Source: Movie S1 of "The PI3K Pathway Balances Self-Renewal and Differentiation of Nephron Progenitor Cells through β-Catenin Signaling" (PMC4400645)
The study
The authors culture embryonic mouse kidneys, block the PI3K pathway with small-molecule inhibitors, and test what the pathway does in embryonic nephron progenitors, the cells that give rise to all nephrons.

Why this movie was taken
It follows progenitors and their descendants live. E11.5 kidneys carry Six2-CreGFP and a Rosa26-tdRFP Cre reporter. GFP (green) reports current Six2 expression. RFP (red) permanently marks cells that have expressed Six2 and their descendants. Progenitors are therefore designed to be GFP+/RFP+, and descendants no longer expressing Six2 GFP-/RFP+. Fluorescence is overlaid on bright field (grey). Left panel: control. Right panel: 20 µM Ly294002, a PI3K inhibitor. Images were taken every 20 min for about 69 h; the printed clock runs from 0 to 4120 min. Scale bars 100 µm. The right panel is black in the last usable frame; the paper does not say why, so do not read this as biology.

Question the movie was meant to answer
How do Six2-expressing cells and their descendants behave over time in culture, with and without PI3K inhibition?

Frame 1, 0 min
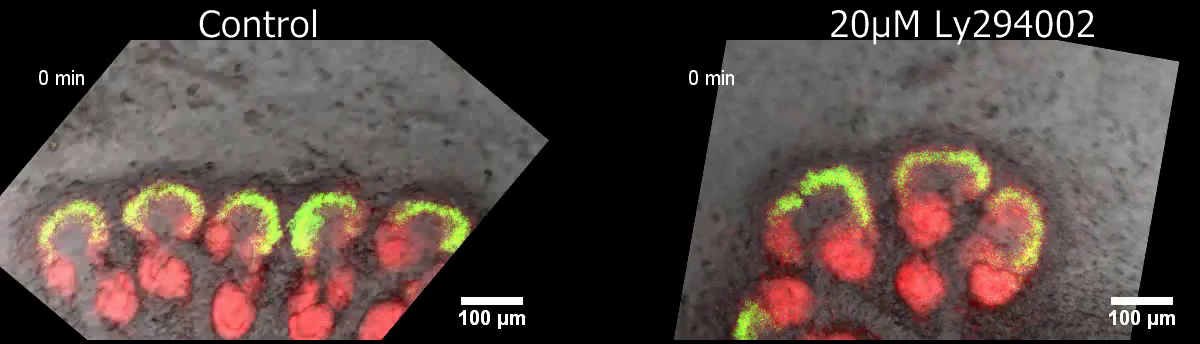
Each ureteric tip at the edge of these kidneys wears a cap of nephron progenitors. The epithelial tip carries no reporter and is the dark space inside each Six2-GFP arc, while unlabelled stroma probably fills the gaps between caps. In other work, progenitor-derived GDNF drives the ureteric tip to grow and branch, and tip-derived Wnt9b helps both to renew progenitors and to induce some to differentiate. Induced cells lose Six2, gather under the tip's flank and epithelialise into renal vesicles, then nephron tubules. Growth-factor receptors such as Ret and FGF receptors signal partly through PI3K, so Ly294002 could affect tip branching, progenitor survival and division, or the balance between renewal and commitment.

Both kidneys are already making nephrons. GFP+ caps surround the tips, and beneath them lie compact RFP+/GFP- bodies, probably renal vesicles and later nephron stages. An E11.5 kidney has barely begun branching, so these explants had probably been cultured for some time before the clock started. RFP is weaker in the caps than in the descendants, probably because the reporter protein is still accumulating after recombination. The treated kidney begins with intact caps and descendants too, giving a baseline for later divergence.

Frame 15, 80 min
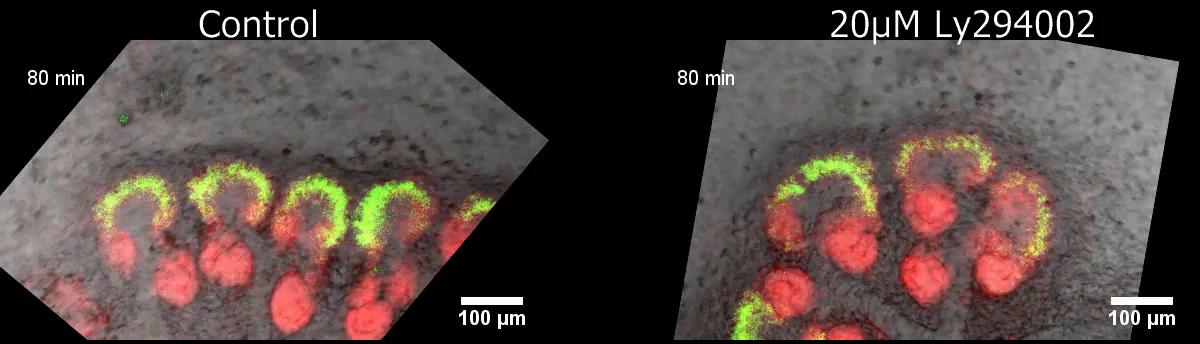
Neither kidney has visibly branched a tip or formed a new nephron body, as expected for only 80 minutes of a process that takes many hours. In the control, caps, tips and RFP+ descendants shift together by about 100 µm with their spacing largely kept, so the explant has slid or the stage has drifted; the progenitors are not migrating along the kidney edge. Its caps remain continuous, GFP-bright sheets.

In the treated kidney, the progenitors of two caps show sparser, weaker GFP, leaving RFP more apparent along the arcs, while the neighbouring cap still has a bright stretch. This could be an early fall in Six2 expression or cell loss under PI3K inhibition. However, GFP typically lasts many hours, so switching off its transcription alone should not dim it this fast. A change in focus or detection, which also makes the signal grainier, is at least as likely; only a sustained decline would point to the progenitors.

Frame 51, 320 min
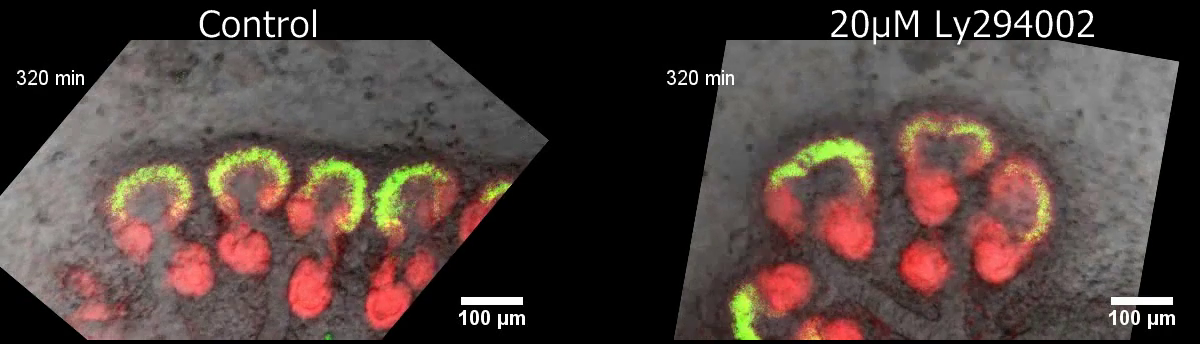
In the control, progenitors at the flanks of the tips are committing to nephrons. Both inner ends of the second cap shift from mixed GFP/RFP to mostly RFP and round into small knobs by about 200-320 min, and the third cap's deep end turns RFP-rich too. These cells are probably pretubular aggregates gathering in response to tip-derived Wnt9b. Because GFP outlasts its transcription, Six2 was probably falling before they looked GFP-poor. The compact RFP+ body at the third cap's other flank was there from the start; GFP specks over it between 40 and 120 min are probably detection grain. The caps over the tips stay GFP-bright, so commitment remains confined to the flanks.

In the treated kidney, the leftmost cap keeps its strong GFP arc. The middle and rightmost caps remain about 40% below their starting GFP area, but hardly fall further after 80 min, so a progressive loss of progenitors is not yet evident. The middle cap dips at its centre from about 120 min with a GFP-poor gap, probably over a cleft in the underlying tip. If so, the inhibitor has not yet stopped early tip reshaping, but no separate daughter tips are visible.

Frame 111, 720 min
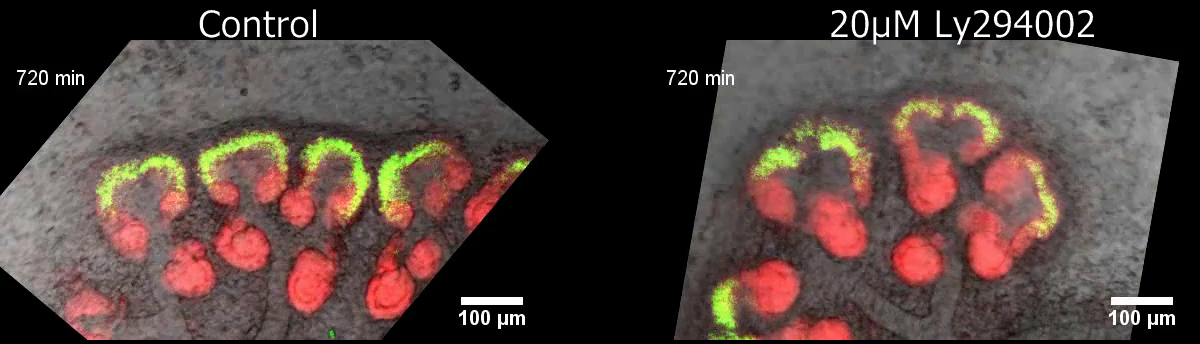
In the control, the ureteric tips are widening, probably ahead of branching, while progenitors keep committing at their flanks. The two leftmost caps flatten from horseshoes into broad arcs but stay GFP-continuous, so progenitors keep covering the growing tips. Small RFP+ bodies round up beneath the cap ends, now on both sides of the second tip's stalk. These are probably new pretubular aggregates or early renal vesicles, formed without visibly depleting the caps.

In the treated kidney, the middle tip is bifurcating: the dip in its cap deepens until two GFP+ arcs flank a clear cleft by about 720 min, so PI3K inhibition has not stopped branching. The middle and rightmost caps also regain most of their starting GFP, so their early dimming was probably detection or focus. The leftmost cap loosens from about 440 min, then a GFP-poor gap opens between bright clusters, either another split or local dispersal or loss. Commitment continues at several flanks: the inner limbs of the leftmost and middle caps become RFP-dominated, and RFP+ cells round up at the rightmost cap's upper end. Early differentiation is therefore not blocked, but whether these caps can replenish themselves remains open.

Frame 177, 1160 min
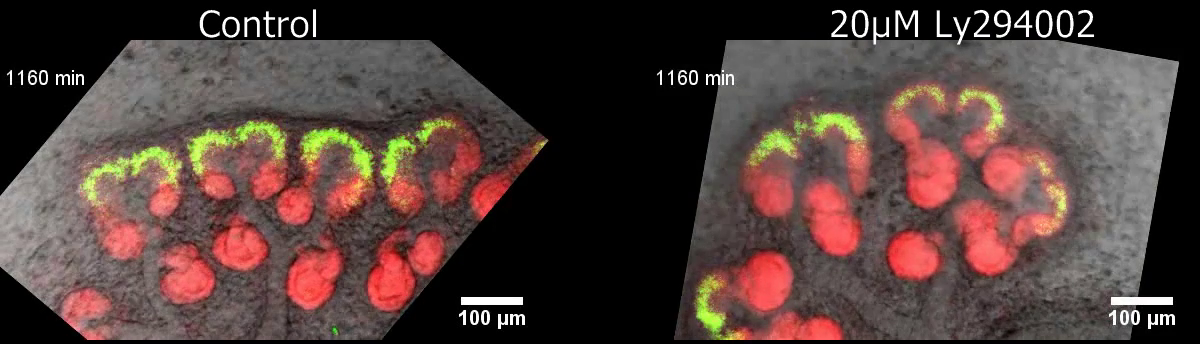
In the control, the ureteric tips are now bifurcating and the progenitors are dividing between the daughters. The leftmost cap dips at its centre by about 920 min and the second follows by about 1160 min, each turning a flat arc into two lobes. The fourth cap also thins and opens a narrow gap, probably over another cleft. Commitment continues at the flanks: the inner ends of the third and fourth caps shift from mixed GFP/RFP to mostly RFP as cells gather into rounded clusters, while GFP stays strong over the tips.

In the treated kidney, two tips bifurcate with the inhibitor present. The middle cap's arcs now curl around two daughter tips facing each other across the cleft, and the leftmost cap resolves into two arcs, favouring tip bifurcation over local loss as the cause of its gap. This is notable because the same dose blocks GDNF-dependent budding from isolated Wolffian ducts [PMC3773342]; tips already formed may need less PI3K activity, or inhibition here may be partial. GFP is starting to thin, falling by about a quarter over the middle tips since 720 min and more over the rightmost, where RFP+ bodies round up at both ends. Commitment may be outpacing renewal there, although reduced division, death or focus could contribute.

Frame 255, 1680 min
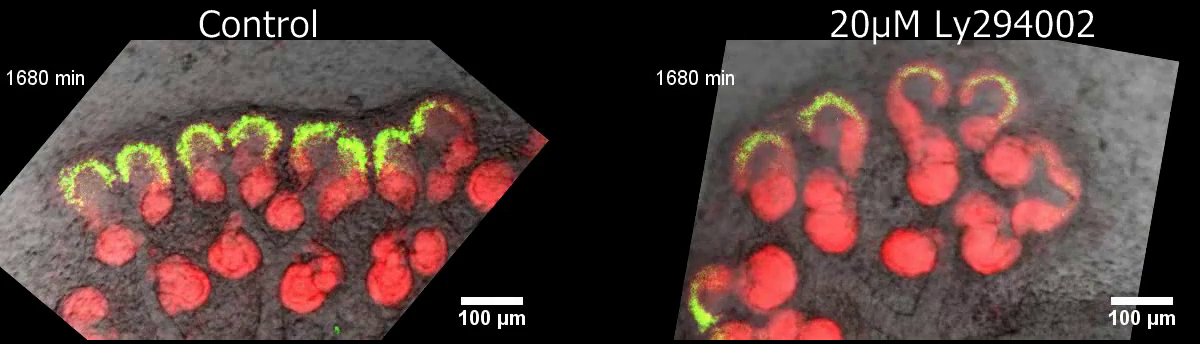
In the control, the progenitor pool keeps pace with branching. The two leftmost caps finish dividing: the bridges over their clefts thin, then part by about 1400-1680 min, giving each daughter tip its own GFP-bright arc. The fourth cap is also splitting, into an inner arc above a rounding RFP+ body and an outer arc over a second tip, still nearly touching. The third cap develops a notch as its tip probably starts to split. RFP+ bodies beneath the flanks persist while the total GFP-bright area hardly changes, so renewal is probably replacing the cells that commit.

In the treated kidney, the leftmost cap separates as well, so two tips have now each made two daughters, but their progenitors are not replenished. GFP thins steadily across every cap until about half the starting GFP-bright area is left, and the rightmost falls from a bright arc to a few specks. RFP+ bodies stay sharp, which makes focus an unlikely cause. That GFP-poor rim stays filled with RFP+ cells and even thickens, so many of its cells have probably lost Six2 expression rather than died. This sustained decline strengthens the case that commitment is outpacing renewal under PI3K inhibition, although slower division, death or off-target effects such as mTOR inhibition could contribute.

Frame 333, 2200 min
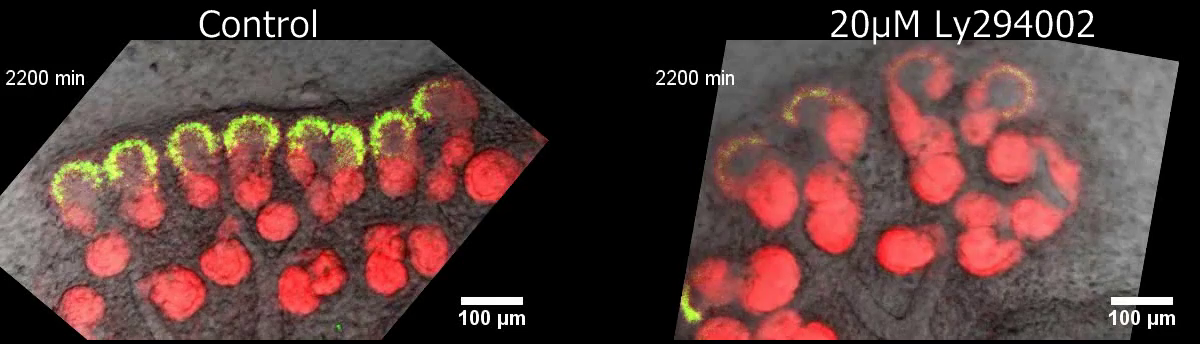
In the control, two more ureteric tips complete splits while their progenitors keep both renewing and committing. The fourth original cap parts by about 1920 min, and the notch in the third deepens until two GFP-bright arcs meet at a narrow cleft by about 2120-2200 min, so four original caps have become eight. Beneath the third, an elongated RFP+ mass becomes constricted into two lobes, either one nephron reshaping or two lying together, while the opposite flank's GFP-speckled cluster becomes more purely RFP+. Total GFP-bright area holds, so recruitment does not visibly drain the pool.

In the treated kidney, the progenitor state keeps collapsing, to roughly a tenth of the starting GFP-bright area. The outer leftmost arc falls to scattered specks by about 1920 min, its sister follows, and the two uppermost arcs become mostly RFP+. A cap at the lower-left edge keeps a bright patch, arguing against general signal failure; it shrinks partly because it slides out of the field. The rightmost tip shows where the cells go: its former cap, now almost purely RFP+, gathers into a thick wedge on the tip's outer face. No new cleft appears, perhaps because fewer progenitors supply less GDNF, or because PI3K inhibition acts on the tips directly.

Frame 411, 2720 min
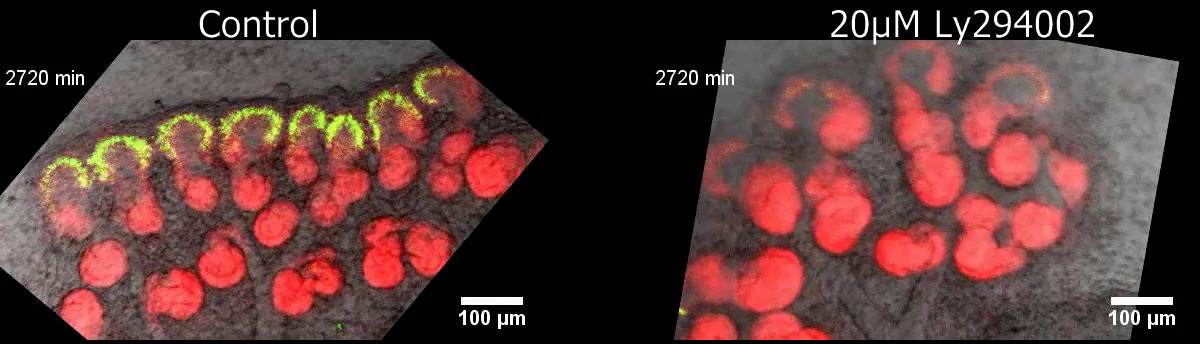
In the control, the ureteric tips advance outward with their progenitors while the young nephrons stay behind. Several caps move roughly 15 µm toward the kidney edge relative to the RFP+ bodies beneath them, stretching the RFP+ strands between. The bodies round up, probably as renal vesicles epithelialise. The fourth cap along the edge, a daughter of the original second, broadens and flattens, perhaps ahead of another split, and a new RFP-rich cluster gathers at its inner flank by 2440-2720 min. Commitment thus continues one flank at a time while the GFP+ pool persists.

In the treated kidney, the last progenitors are running out while cells that had been progenitors build a new nephron body. On the rightmost tip, the RFP+ wedge of former cap cells draws in and rounds up, probably an aggregate condensing where a cap used to be. That points to commitment as the fate of many of these cells. Elsewhere only sparse GFP specks remain on the rims, and the lower-left patch shrinks to a sliver at the field edge. The tapered RFP+ mass beneath the topmost tip constricts into rounded segments, and a deeper body begins to fold, so committed cells can still organise with PI3K inhibited. The tips remain, but none visibly divides.

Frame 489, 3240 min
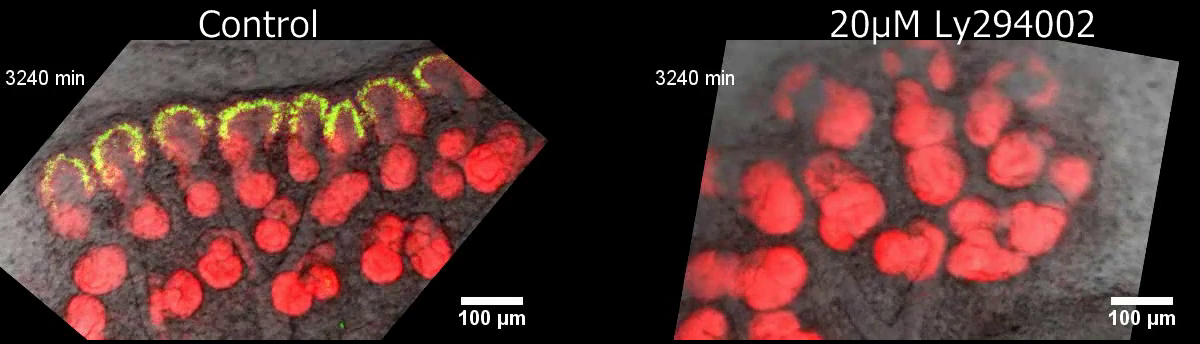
In the treated kidney, no progenitor state remains detectable: the last GFP specks on the tip rims fade by about 2880 min and the lower-left sliver also disappears, though it lay at the field edge. The former cap of the rightmost tip completes its condensation into a smooth, round RFP+ body sitting on the tip's outer face, so cap cells that lost Six2 have probably gone on to found a nephron. On the upper-left and upper-right tips, the thinner RFP+ rims open into gaps and short clumps, either smaller aggregates or partial loss of cells. Older nephrons keep maturing: one deep body folds into a crescent cupped around a ball, probably a comma- or S-shaped body. The loss therefore falls on the progenitors.

In the control, GFP+ caps persist, a little thinner than before, while commitment continues. RFP+ cells condense beneath the narrow sixth cap, becoming distinct by 3160-3240 min, and a GFP-speckled cluster gathers under the second. Deeper, two touching RFP+ lobes lose the constriction between them and form one smooth, elongated body, probably one nephron remodelling, though overlap is possible. A dimmer lobe also emerges beside a neighbouring vesicle, perhaps as it elongates or as an overlapping nephron shifts into view.

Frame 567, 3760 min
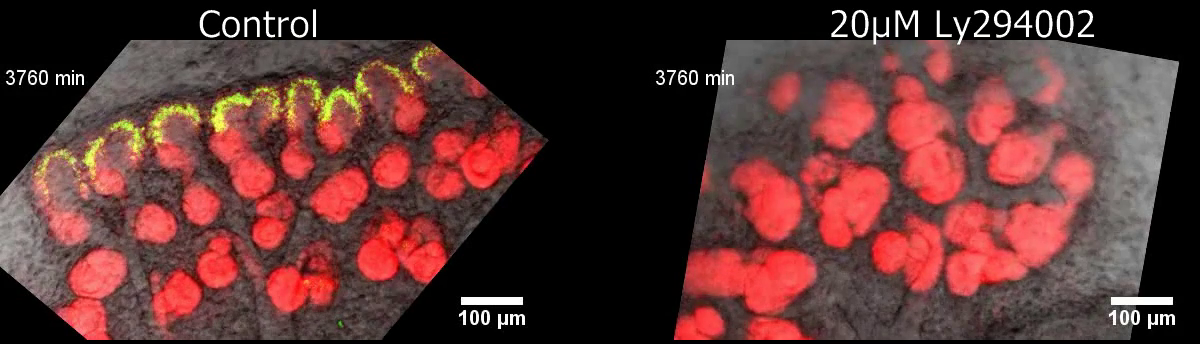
In the control, the fourth cap along the edge, a daughter of the original second, begins the split its broadening foreshadowed. A central dip appears by about 3320 min and deepens, dividing the GFP+ progenitors into a thick inner arc and a sparser partner, still barely bridged. Commitment accompanies it: beneath the thick arc, RFP+ cells round into a new body against an older vesicle, either a second nephron or a new segment joining the first. Other caps feed nephrons too, as the cluster beneath the second compacts into a smooth RFP+ body and those under the third and sixth become more distinct. Some caps, notably the leftmost, look sparser, perhaps an early sign of decline in long culture, or of focus.

In the treated kidney, GFP does not return, so no renewed progenitor pool is detectable. The RFP+ rim remnants of the upper-left and then the upper-right tip draw into compact clumps, supporting final aggregation, though they also shrink and cell loss may contribute. Older nephron bodies still remodel: the lower-right mass separates into rounded lobes, its neighbour's crescent separates more sharply from the ball, and a body beneath an upper tip bends into a C. Nephron morphogenesis thus continues under PI3K inhibition after progenitor exhaustion.

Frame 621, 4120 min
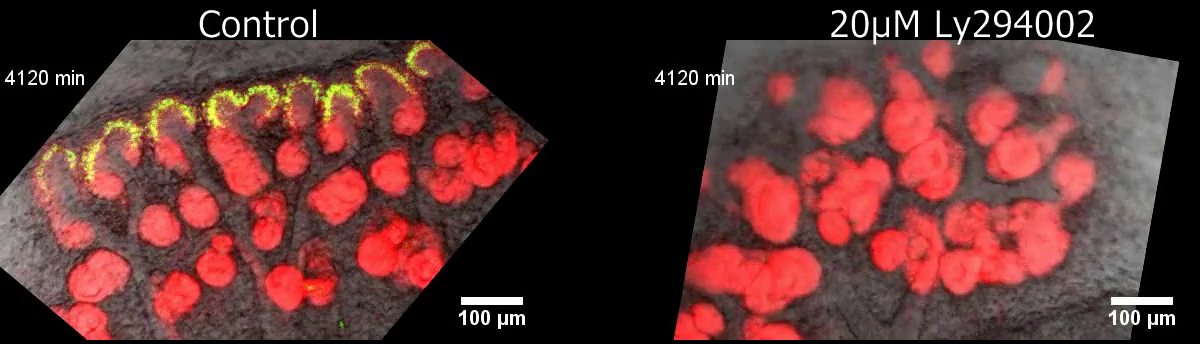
In the control, progenitors still renew alongside branching almost 69 hours in. The fourth cap's sparse outer partner fills into a GFP-bright arc by about 4000 min, so two lobes now meet at a cleft. Local proliferation or cell movement could do this, though focus may contribute. The leftmost cap stays thin and patchy and its neighbour thins to a gap over one shoulder; across the caps that stay in view, the GFP-bright area is about a quarter smaller than at 2200 min, so renewal may be slipping. Beneath the fourth cap, the newer RFP+ body and older vesicle merge into one elongated mass with only a faint waist, perhaps one nephron lengthening, or two overlapping.

In the treated kidney, no GFP+ pool returns, and the RFP+ clumps left on the two upper tips shrink, through compaction or loss. Existing nephrons keep remodelling: the deep central body's crescent and the folds in its neighbours sharpen, while some margins turn granular, perhaps through cell rearrangement or death. The contrast supports PI3K activity sustaining progenitors more than nephron morphogenesis, but cannot fully separate commitment from death, or PI3K from Ly294002's other targets.

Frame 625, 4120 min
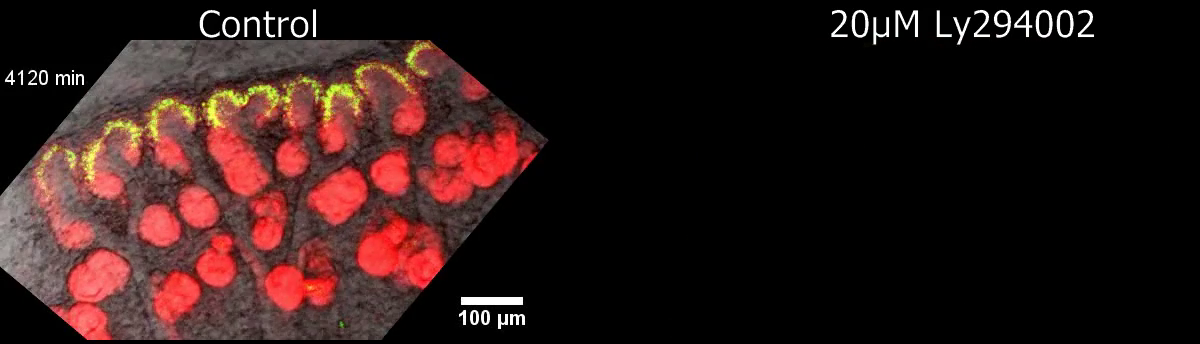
Neither kidney shows any new biology here: the clock still reads 4120 min, and the control's GFP+ caps and RFP+ nephron bodies are unchanged. The treated kidney is simply not shown, so its blank panel is not evidence of tissue death or loss of RFP; moments earlier its nephron bodies were still strongly RFP+, some of them folded.

The endpoint therefore rests on that last visible comparison. Control progenitors still cap the ureteric tips above their descendants, so a renewing pool remains after about 69 hours. With Ly294002, RFP+ descendants persist without a detectable GFP+ pool, so this kidney probably has little capacity to found further nephrons. Whether its progenitors were spent mainly by committing or also by dying is unresolved, and with no washout shown, so is whether the loss could be reversed.

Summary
Six2+ progenitors cap each ureteric tip, supporting its branching while releasing cells at its flanks to form nephrons; the pool lasts only if renewal matches commitment and branching. In the control, GFP-poor RFP+ knobs gather at the cap ends from about 200-320 min. Tips bifurcate in turn: the two leftmost caps separate by 1400-1680 min, the fourth by about 1920 and the third by about 2200, turning four caps into eight; a daughter of the second clefts again from about 3320 min. Each daughter tip inherits GFP+ cells, and caps remain at 4120 min, though thinner, above many RFP+ nephron bodies.

With Ly294002, the kidney starts with intact caps and two tips still bifurcate: the middle cap shows a clear cleft by 720 min and the leftmost separates by 1680 min. GFP-bright area then falls to half by about 1640 min and a tenth by about 2240, and none is detectable after about 2880. The rims stay RFP+; the rightmost thickens and condenses into a round RFP+ body by 3240 min, while others break into clumps that shrink. Existing nephron bodies persist, constrict and fold.

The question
Six2-expressing cells persist over branching tips in the control while supplying RFP+/GFP- descendants at the flanks (720, 2200, 4120 min). Under PI3K inhibition they fade from the tips (2200 min) and are undetectable by 3240 min, while descendants survive and remodel; RFP+ area more than doubles in both kidneys, though brightening RFP inflates this. The movie answers clearly how the populations behave in these two explants, but only partly why. One cap turning GFP-poor in place and rounding into a nephron-like body (1680-3240 min) favours commitment without sufficient renewal. Shrinking clumps and granular margins leave room for death, and without division, death or single-cell tracking the shares remain unseparated. One explant per condition and Ly294002's other targets, including mTOR, limit attribution to PI3K. The final black panel is uninformative.

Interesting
First, the treated cells lose GFP while still ringing the tips (1680-2200 min), and only then does the rightmost rim condense, over the tip rather than under its flank. Six2 loss may precede aggregation, and commitment may spread across the whole cap. Elsewhere, Wnt4-expressing cells can migrate back into the progenitor pool [PMC6363379], so inhibition might instead prevent such a return. Moderately confident; stain rims for Six2, Cited1, Wnt4, Lef1 and cleaved caspase-3, and track single cells.

Second, two treated tips divide, but no new cleft appears after GFP thins. In the study's β-catenin reporter movie, the treated ureteric tree also branches early, then seems to gain few tips as its branches thin. Branching may stall because progenitor signals such as GDNF run out, or because the inhibitor acts on the tip. Low confidence in the cause; add GDNF, or delete PI3K subunits in progenitors or tips separately.

Third, control caps become thinner and patchier late, with about a quarter less GFP-bright area than at 2200 min over the caps staying in view. Progenitors per tip may fall as branching and commitment share out the pool, or culture may weaken renewal. Low to moderate confidence, since focus and GFP level also matter; count Six2+ cells per tip in three dimensions, with EdU, against age-matched kidneys in vivo.

